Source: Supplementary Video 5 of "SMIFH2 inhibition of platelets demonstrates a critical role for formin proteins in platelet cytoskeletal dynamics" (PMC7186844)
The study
Formins are proteins that promote assembly of linear actin filaments, acting through their FH2 domain. The authors treat human and mouse platelets with SMIFH2, a small-molecule inhibitor of FH2 domains, and examine platelet shape, actin and microtubules, and platelet behaviour under flow.

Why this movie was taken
It belongs to the flow experiments. Whole human blood, with or without SMIFH2, is passed over collagen for 10 min at a shear rate of 1000 s-1, and platelet thrombi form on the surface. The thrombi appear bright on a dark background in greyscale; the text available does not name the label. The file opens with a title card. The last frame is a single full-field view; the example videos probably play one after another, but their order and the SMIFH2 concentrations shown are not certain from the text. Clock at upper left in min:sec, reading 10:00 in the last frame. Scale bar 25 µm.

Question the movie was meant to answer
How do platelet thrombi build up on collagen under flow over 10 min, and does SMIFH2 treatment of the blood change this or not?

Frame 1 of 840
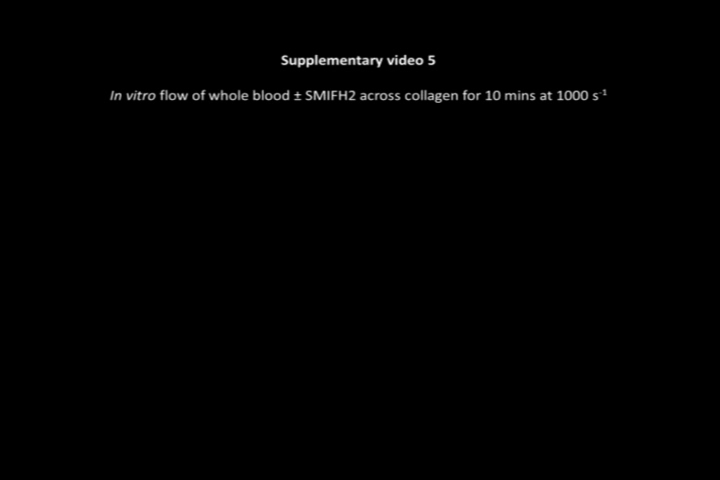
Platelets in flowing whole blood are about to meet immobilised collagen, the matrix protein that a damaged vessel wall exposes. At 1000 s-1, a shear rate typical of small arteries, platelets in other studies cannot bind collagen firmly straight from the stream. Von Willebrand factor from plasma first coats the collagen and catches them through GPIb, which slows them. GPVI then signals from collagen, integrins α2β1 and αIIbβ3 activate, and the platelets stop and spread. Released ADP and thromboxane A2 recruit passing platelets, which fibrinogen and VWF bridge through αIIbβ3 into a thrombus. Red cells help by pushing platelets toward the wall.

Actin is rebuilt during this sequence, with Arp2/3 making branched networks and formins, through their FH2 domains, extending linear filaments. SMIFH2 blocks FH2 domains, so the comparison asks whether capture, growth or stability of thrombi needs formin activity. Any effect would need cautious reading, because SMIFH2 also inhibits some myosins and reaches every blood cell.

No platelets are in view yet: this frame is the title card, naming whole blood with or without SMIFH2 over collagen for 10 min. It therefore gives no evidence about adhesion in either condition.

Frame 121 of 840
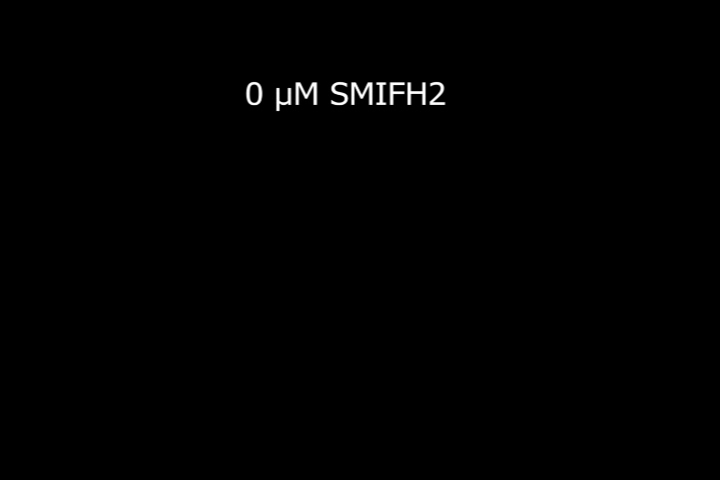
Platelets with their formins uninhibited come first: a second card labels the coming sequence 0 µM SMIFH2, which settles that the untreated blood opens the comparison. No blood or collagen surface has been shown yet, so nothing can be said about adhesion.

In this condition both FH2-driven linear filaments and Arp2/3 branched networks should be available to each platelet as it lands, so the run sets the reference for how soon platelets attach, how far thrombi spread and thicken, and whether they hold or shed pieces at 1000 s-1. That reference matters because thrombus growth in flow assays varies widely with donor, platelet count, haematocrit and collagen coating. The card does not say whether this blood received the drug's solvent, probably DMSO, so a solvent effect cannot be judged from it.

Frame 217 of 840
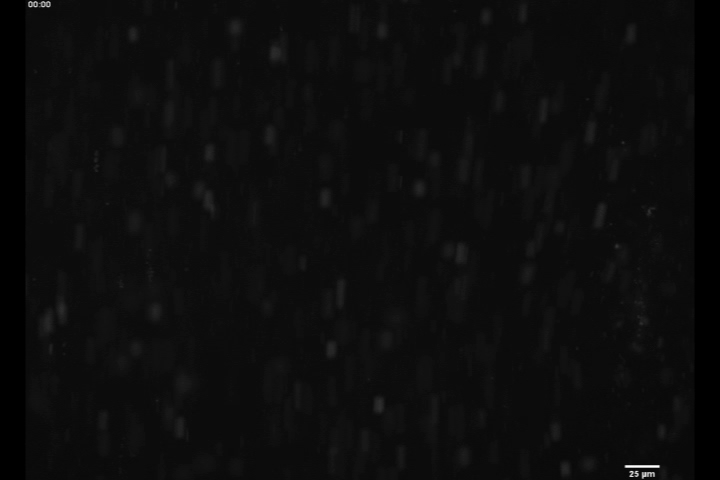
Untreated platelets are now streaming over the collagen, mostly as single cells, and no thrombus has formed at 00:00. Many appear as faint smears, all stretched along one axis, roughly 10 to 25 µm long. That is several times a resting platelet's 2 to 3 µm, so the length records travel during the exposure and not cell shape; their breadth suggests that many are out of focus, above the surface.

Because flow slows toward the wall, the shorter, brighter marks are probably platelets moving slowly near the collagen, some perhaps already held by VWF and GPIb. One frame cannot separate tethering from slow passage. A sparse, flow-aligned row of sharp specks lies at the surface near one side. These could be the first attached platelets or fragments along a collagen fibre, or simply debris; whether they persist and gather neighbours will decide. This nearly bare surface is the baseline for untreated thrombus growth.

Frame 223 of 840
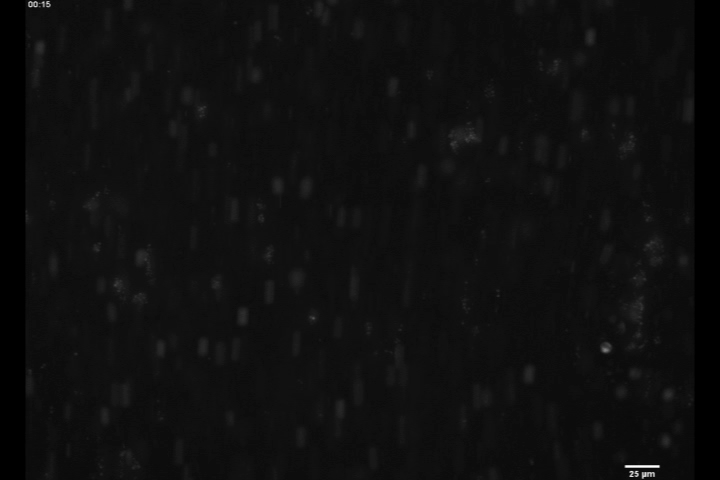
Untreated platelets are now sticking firmly to the collagen, and by 00:15 the first small aggregates have formed. The row of specks questioned earlier has persisted and thickened into a chain of granular clusters, so most of it was probably attached platelets rather than debris. New clusters have appeared on previously bare surface, the largest about 20 µm across and made of many bright points roughly platelet-sized.

The collagen between clusters is still nearly empty although platelets stream over all of it. Capture is therefore local, probably where collagen fibres hold the most VWF and engage GPVI best. Platelets held there would then release ADP and thromboxane A2 and recruit others through αIIbβ3, though collagen alone could explain clusters this early.

A sharp, round body about 8 µm wide beside the chain is too large for a single platelet and is possibly a labelled leukocyte.

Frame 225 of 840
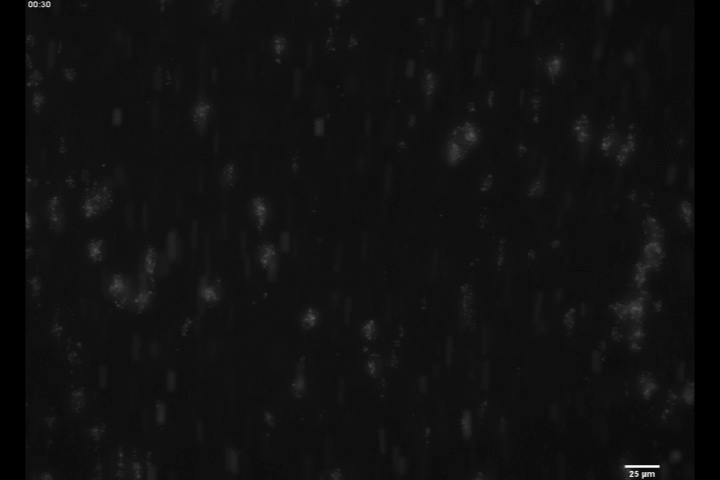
Untreated platelets are now both seeding new deposits and building on those already attached, so by 00:30 distinct small thrombi stand across the collagen. Clusters that were a few platelets at 00:15 hold the same positions and have grown into granular mounds, many about 10 by 20 µm. The long chain has filled in to nearly 100 µm. Dozens of further deposits have also started on collagen that was bare 15 s earlier, so free capture sites are still plentiful. Growth of the older clusters fits attached platelets recruiting others, probably through released ADP and thromboxane A2 and αIIbβ3 bridging, although collagen patches that simply capture better could also contribute.

Many thrombi lengthen along the flow axis, as expected if arriving platelets settle beside or in the wake of held ones. The haze around the larger mounds suggests stacking above the focal plane. None of the clearly traceable clusters has been lost, so early bonds withstand the shear. The round body beside the chain is gone, so if it was a leukocyte it was not firmly attached.

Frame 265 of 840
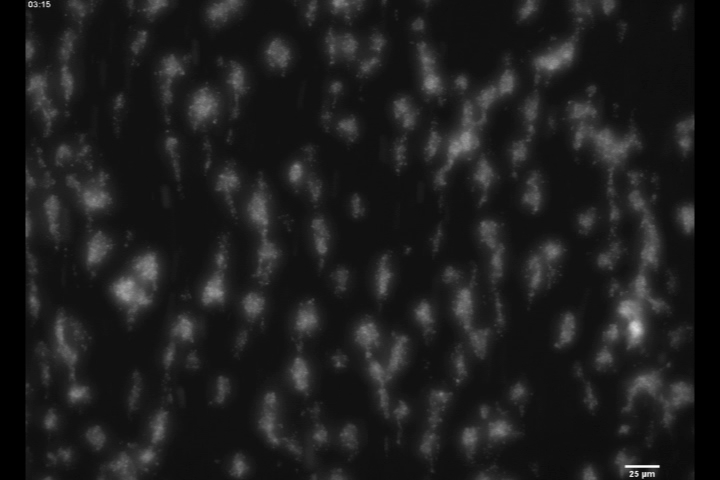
Untreated platelets seed and thicken thrombi together over this interval, so the field goes from scattered small clusters to a dense population of mounds by 03:15. New deposits keep appearing on bare collagen until about 01:30, but in falling numbers, probably because the best capture sites fill up. After that, growth at existing sites dominates. Sharp granules blur into bright, hazy mounds, as expected when platelets stack above the focal plane, and neighbouring thrombi fuse into larger ones, some 30 to 40 µm across.

Thin rows of single platelets now trail from many mounds along the flow axis, about twice as often on one side as on the other, probably downstream. In other studies, slower flow behind a thrombus favours platelet recruitment; VWF strands or collagen fibres could also hold these rows.

Traceable thrombi keep their positions without clear shedding, suggesting αIIbβ3 bridging is strong enough for this shear. Bare collagen still separates them.

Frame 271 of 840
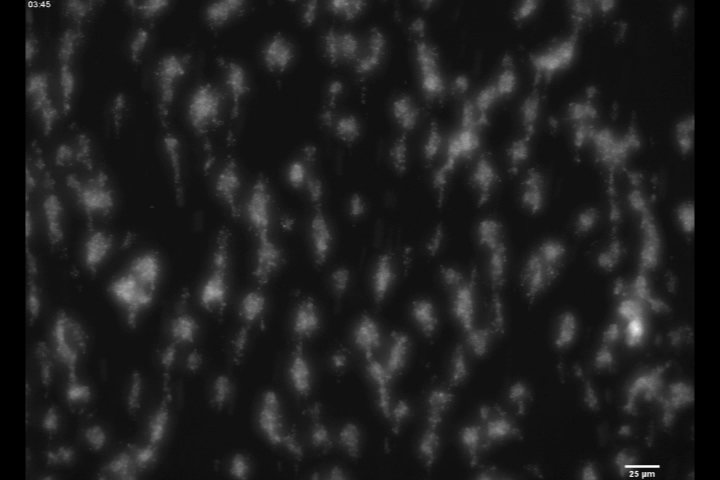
Untreated platelets keep adding to existing thrombi, which spread and fill in together over these 30 s at only a slightly slower pace than before. The footprint, haze included, grows from about 39 to 42% of the field by 03:45. Nearly every mound and trailing row keeps its place, while a few closely paired deposits look more continuous: the clefts within the large two-lobed thrombus and a smaller pair have partly closed. Arriving platelets probably lodge in these sheltered gaps and bind neighbours through αIIbβ3. Contraction by actin and myosin could also draw the lobes together, but the outlines shrink too little to show it, and slight refocusing could mimic part of the change.

Only a few faint specks have been added on bare collagen, so new seeding remains slow. The dimmer, smoother thrombi at 03:30 reflect a brief loss of focus, not platelet loss, since the same granular clusters return. No clear shedding is visible, so the attachments continue to hold under this shear.

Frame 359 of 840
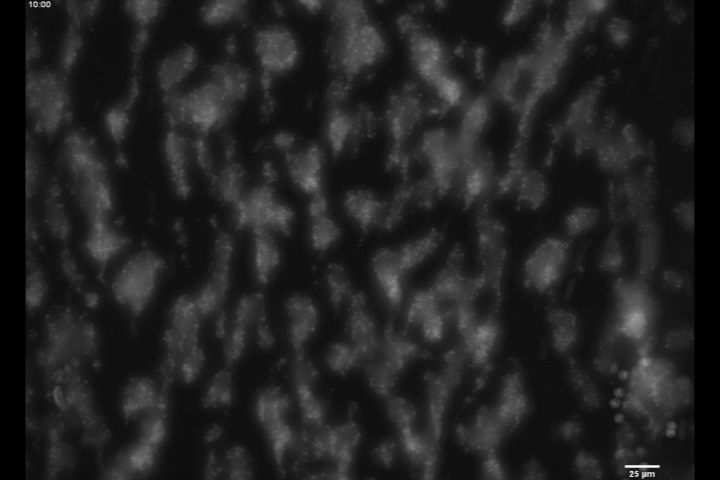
Untreated thrombi widen and fuse more and more slowly, and by 10:00 many separate mounds have joined into broad, branching bands along the flow. In-focus granular platelet area rises from about 20 to 27% of the field, with almost no gain after about 08:15, so arrival may be falling off or new platelets may be stacking out of focus. A mound and the oblique platelet row beside it bridge gradually and are continuous by about 09:00, probably as arriving platelets fill the gap through αIIbβ3. The large two-lobed thrombus instead closes its cleft with little gain in footprint, which fits tighter packing, possibly with actomyosin contraction. Lanes of bare collagen persist, and no major thrombus is visibly lost.

Platelet signal dims late while outlines persist, so bleaching or growth out of focus explains this better than detachment.

Round cells about 6 to 7 µm wide pass or pause beside the thrombi from about 04:45, more often after 08:15. Several form short, segmented, coin-like stacks at 08:30 to 09:30, so they are probably red cells in rouleaux. Red cells aggregate at low shear or stasis [PMC5542914], which suggests slow flow, at least locally beside the tall thrombi.

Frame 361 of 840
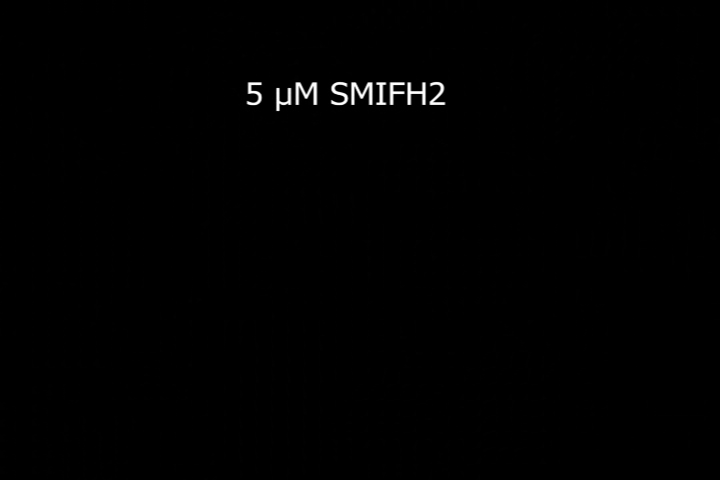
Platelets treated with the formin inhibitor come next: the card announces 5 µM SMIFH2, so the untreated run ended at 10:00 with its thrombi still attached, and their disappearance here is a cut, not embolisation. No treated blood is visible yet, so there is no evidence of a drug effect.

At this dose FH2 inhibition is probably partial. In purified assays, SMIFH2 half-inhibits formin-driven actin assembly at roughly 5 to 15 µM, and plasma proteins may lower the free drug in whole blood. Nonmuscle myosin IIA needs about 50 µM for half-inhibition of its ATPase, although some unconventional myosins are hit at 2 to 30 µM [PMC8121067]. An effect here would therefore point away from direct myosin IIA block, but not to formins alone.

If linear filaments support early anchoring, fewer clusters should be seeded by about 00:30. If they support cohesion, thrombi should seed normally but pack loosely or shed. Normal growth could mean that formins are dispensable or that too little drug reached them.

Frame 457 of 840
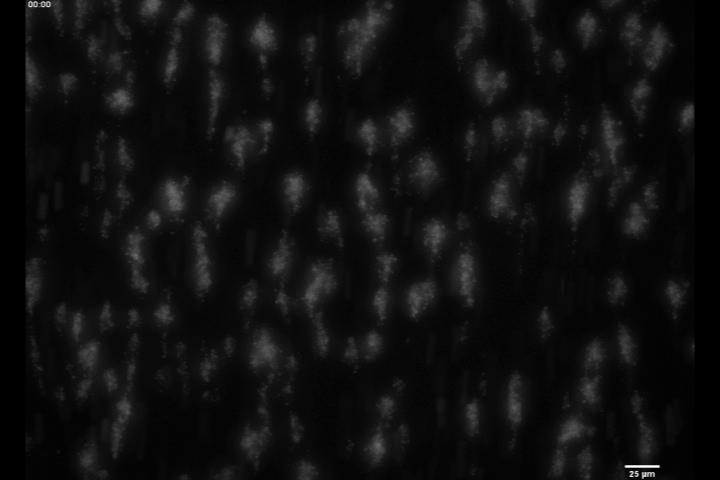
Platelets exposed to 5 µM SMIFH2 have already attached to collagen and built multilayered thrombi, although the clock reads 00:00. Dozens of granular, hazy mounds, many 15 to 25 µm wide, stand on the surface, whereas untreated platelets had left it nearly bare at this reading. Mounds this thick cannot form in an instant, so recording probably began after blood had been flowing for some time, or the clock is offset. A faster start caused by the drug cannot be inferred.

Seeding was therefore missed, and my proposed test of cluster number by 00:30 no longer works. Still, capture, firm adhesion and stacking all proceed at this dose, so any formin activity it blocks is not essential for them. Platelet rows trail mostly from one side of the mounds along the flow, much like untreated thrombi near 03:15, suggesting similar sheltered recruitment. Faint smears show platelets still streaming past. Cohesion and shedding can be judged only from later frames.

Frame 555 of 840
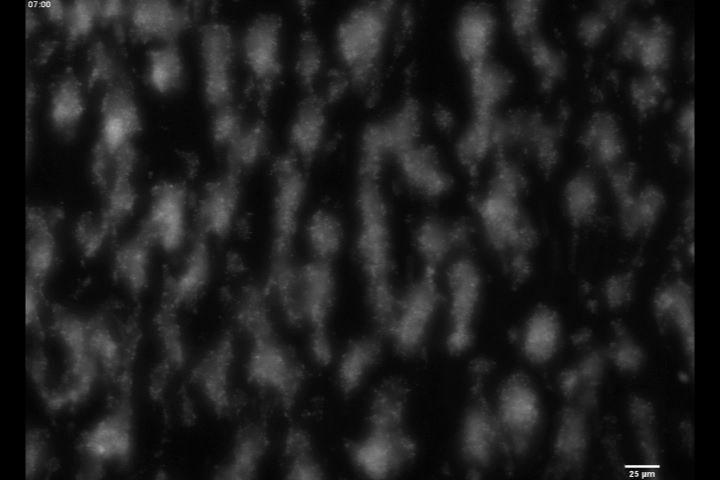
Platelets in 5 µM SMIFH2 keep accumulating and binding one another: between 00:00 and 07:00 the granular mounds widen, thicken and fuse into branching bands along the flow. Clusters in the centre join into a long column by about 02:00, and two parallel platelet rows nearby link by 03:15; haze and bright cores build mainly afterwards. Growth is largely on existing deposits, with only occasional new clusters on bare collagen.

Several mounds keep their upstream edge while their bright centres extend about 10 to 20 µm toward the trailing side. That fits platelets lodging in sheltered flow, although slow downstream creep of the outer layers cannot be excluded.

At 06:30 a chain of round cells 5 to 7 µm wide, partly stacked like coins and nearly 100 µm long, lies beside the thrombi and is gone by 06:45. These are probably red cells in rouleaux, a hint that flow was briefly slow there.

No major thrombus is visibly lost, so the predicted shedding is not supported, and αIIbβ3 bridging probably remains effective at this dose. Small emboli could pass between images. The head start prevents comparing growth rates with untreated blood, and partial formin inhibition may simply be tolerated.

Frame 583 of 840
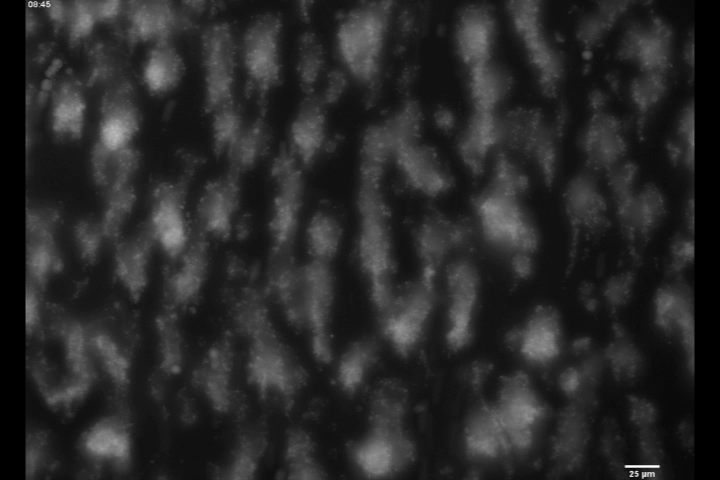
Platelets in 5 µM SMIFH2 are now mostly thickening existing thrombi, with little new seeding on the collagen between 07:00 and 08:45. Two large neighbouring mounds gradually close the gap between them, probably as arriving platelets lodge there. Several cores brighten and become more distinct, and one shifts about 5 µm toward the trailing side. Stacking, contraction or creep of outer platelets could each explain this, and part of the brightening is a field-wide rise from 08:30 that also lifts bare collagen, so the fluid above may already be changing. Major thrombi keep their positions, so cohesion still holds at this dose.

Round cells, roughly 5 to 7 µm wide, again appear singly and in rows beside or over the thrombi from 07:45 to 08:15. Most have moved on by the next image, though one stays in place from 08:15 to 08:30, and a new group is present at 08:45. Some form segmented, coin-like stacks, as expected of red-cell rouleaux. Rouleaux form at low shear or stasis [PMC5542914], so flow may have slowed locally or overall; shedding late in the run may therefore be a weaker test of bond strength.

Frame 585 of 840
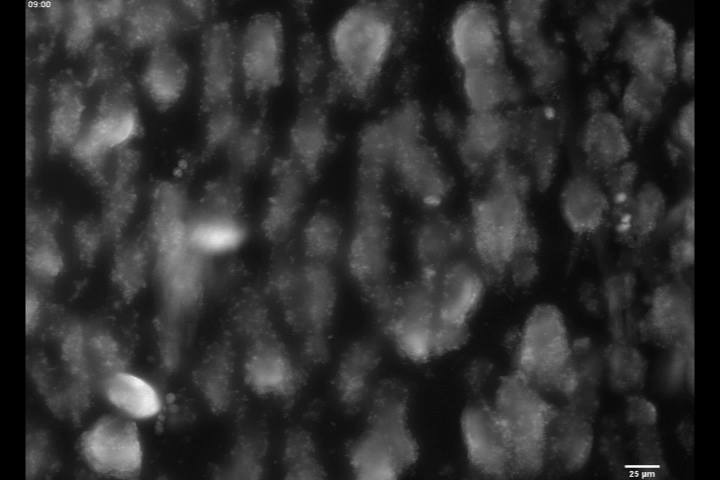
Thrombi in 5 µM SMIFH2 are abruptly rearranged between 08:45 and 09:00, so some upper platelet layers are probably being shifted. A smooth, very bright body, about 38 by 26 µm, now lies at the downstream end of one thrombus, over collagen that was largely bare 15 s earlier. That is too fast for single platelets to build; a dense platelet embolus or a displaced mass is possible, but a bubble or contaminant cannot be excluded. A second bright oval lies beside a mound whose compact core is replaced by a streaked plume tapering over 50 µm or more downstream. The bright core of another mound has stretched from about 25 to nearly 50 µm, obliquely toward its neighbour.

Many other mounds keep their places but look broader, with smooth rounded edges. That is too fast and widespread for platelet accretion alone; a shift in focus toward their tops, altered fluid above them or relaxation under weaker flow is likelier. Red-cell-like groups still lie between thrombi, consistent with slow local flow. Cohesion at this dose is therefore less certain than it seemed, though untreated thrombi might react the same way to disturbed flow.

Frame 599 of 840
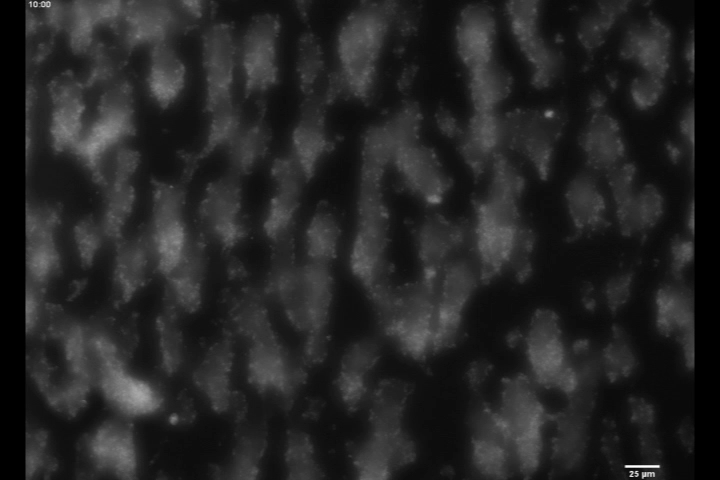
Thrombi in 5 µM SMIFH2 keep their footing on collagen through the disturbance, but some upper platelet masses end up in new places. The mound seen as a streaked plume has its compact core back by 09:15, so that plume was probably passing material or an optical effect. One smooth bright oval has gone by 09:15. The other stays and resolves by 09:45 into a granular lobe, about 38 by 21 µm, joined to the thrombus beside it on collagen that had been largely bare at 08:45. It is probably a platelet mass displaced nearby or carried from upstream and then held. The obliquely stretched core also persists, now joining two formerly separate mounds. Platelet contacts can thus yield and re-form, plausibly through αIIbβ3.

At 09:30 many mounds briefly blur, with glassy, doubled edges, then return sharper and narrower at 09:45. That fits uneven light bending as fluid of different composition passes, possibly buffer replacing blood, plus refocusing. The red-cell-like stacks have cleared by then. Dimmer tops could mean some loose platelets were lost, but no major thrombus is missing.

Almost nothing changes from 09:45 to 10:00 and no passing platelet smears are visible, so growth has paused, probably because few platelets are arriving.

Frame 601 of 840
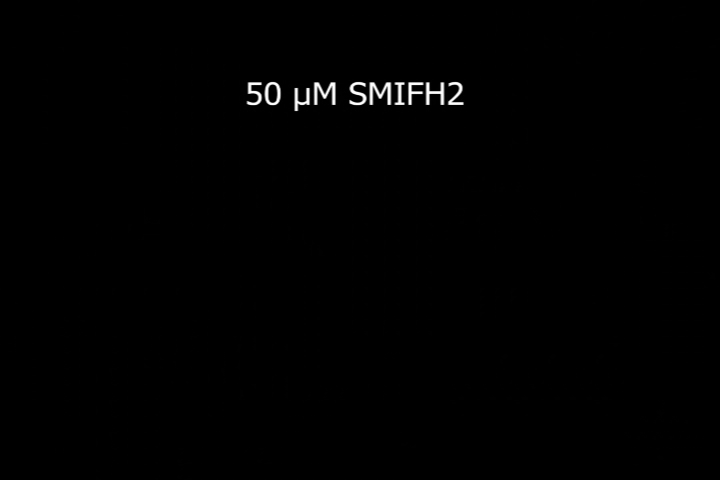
Platelets exposed to ten times more inhibitor come next: the card announces 50 µM SMIFH2. The 5 µM thrombi vanish because of a cut, so they were last seen still attached at 10:00. No blood at the new dose has been shown, so nothing can yet be said about its effect.

At this dose FH2 domains should be blocked far more completely, although plasma proteins and uptake by red cells could still lower the free drug. In purified assays, about 50 µM also halves the ATPase activity of nonmuscle myosin IIA, the motor that contracts platelet aggregates, though its sliding of actin is only partly slowed even at 250 µM; in fibroblasts, 30 µM already cuts traction sharply [PMC8121067]. The logic therefore becomes lopsided. Normal thrombi would suggest that neither process is much needed for growth here, provided the drug reached its targets. Sparse seeding would point to anchoring, and loose or shedding mounds to cohesion or contraction, but neither defect could be pinned on formins alone.

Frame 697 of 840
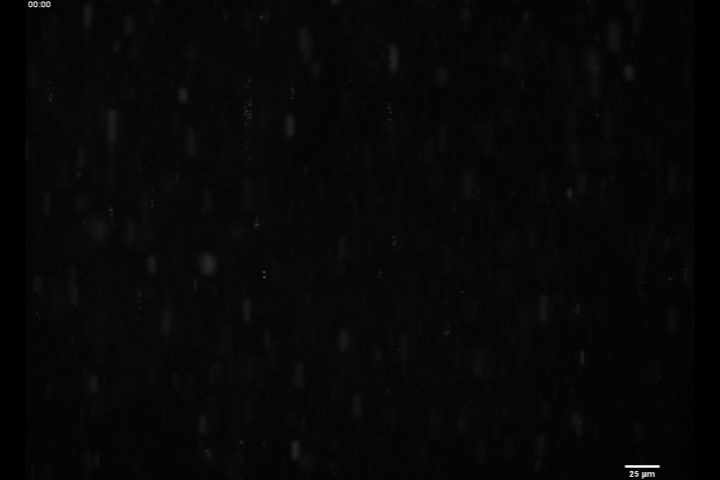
Platelets exposed to 50 µM SMIFH2 are streaming over almost bare collagen at 00:00, and the first few have probably already attached. Sharp, platelet-sized specks, about 2 µm across, sit in a dozen or so small groups scattered over the surface. Several groups form flow-aligned rows, the longest spanning about 50 µm with gaps. Their sharpness, beside smears of passing platelets roughly 10 to 30 µm long, suggests that they are stopped or nearly so. Capture through VWF and GPIb, perhaps along collagen fibres, therefore seems to survive this dose, as expected if that step needs little new actin assembly. One frame cannot tell firm adhesion from brief tethering.

No mounds exist yet, so this run starts close to the untreated one, without the head start seen at 5 µM, and my test of cluster formation by about 00:30 becomes usable here. If α2β1 and αIIbβ3 engage normally, these rows should persist and thicken; if anchoring fails, specks should leave or stay single.

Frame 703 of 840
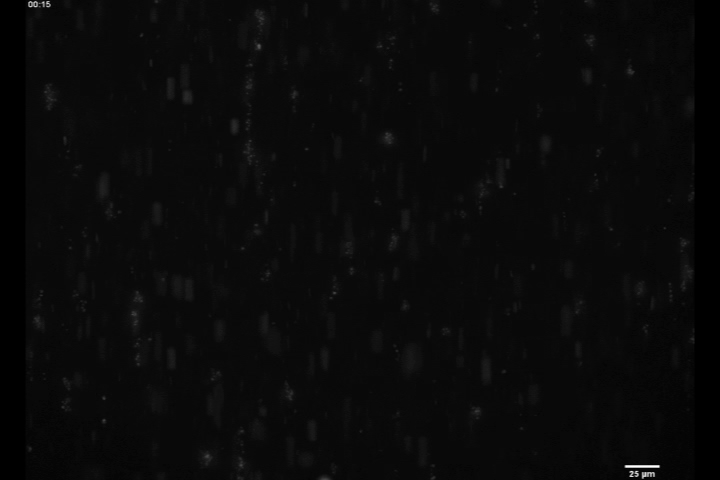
Platelets in 50 µM SMIFH2 are now holding firmly to collagen and gathering neighbours, so most of the specks seen at 00:00 were true attachments. By 00:15 the longest row has filled in and extended to roughly 125 µm, a shorter row has thickened into bright clusters with some haze, and one small group has become a granular aggregate nearly 20 µm long. New clusters have also appeared on bare collagen. A few early specks are no longer recognisable, so some contacts were probably brief, although smears of passing platelets may hide them.

Cluster size and spacing resemble untreated blood at the same reading, which argues against a severe anchoring defect. GPVI signalling and α2β1 and αIIbβ3 engagement probably still work with FH2 domains, and perhaps myosin IIA, inhibited; Arp2/3-built actin may suffice. Small differences in when blood arrived could mask a modest delay, and cohesion and contraction remain untested this early.

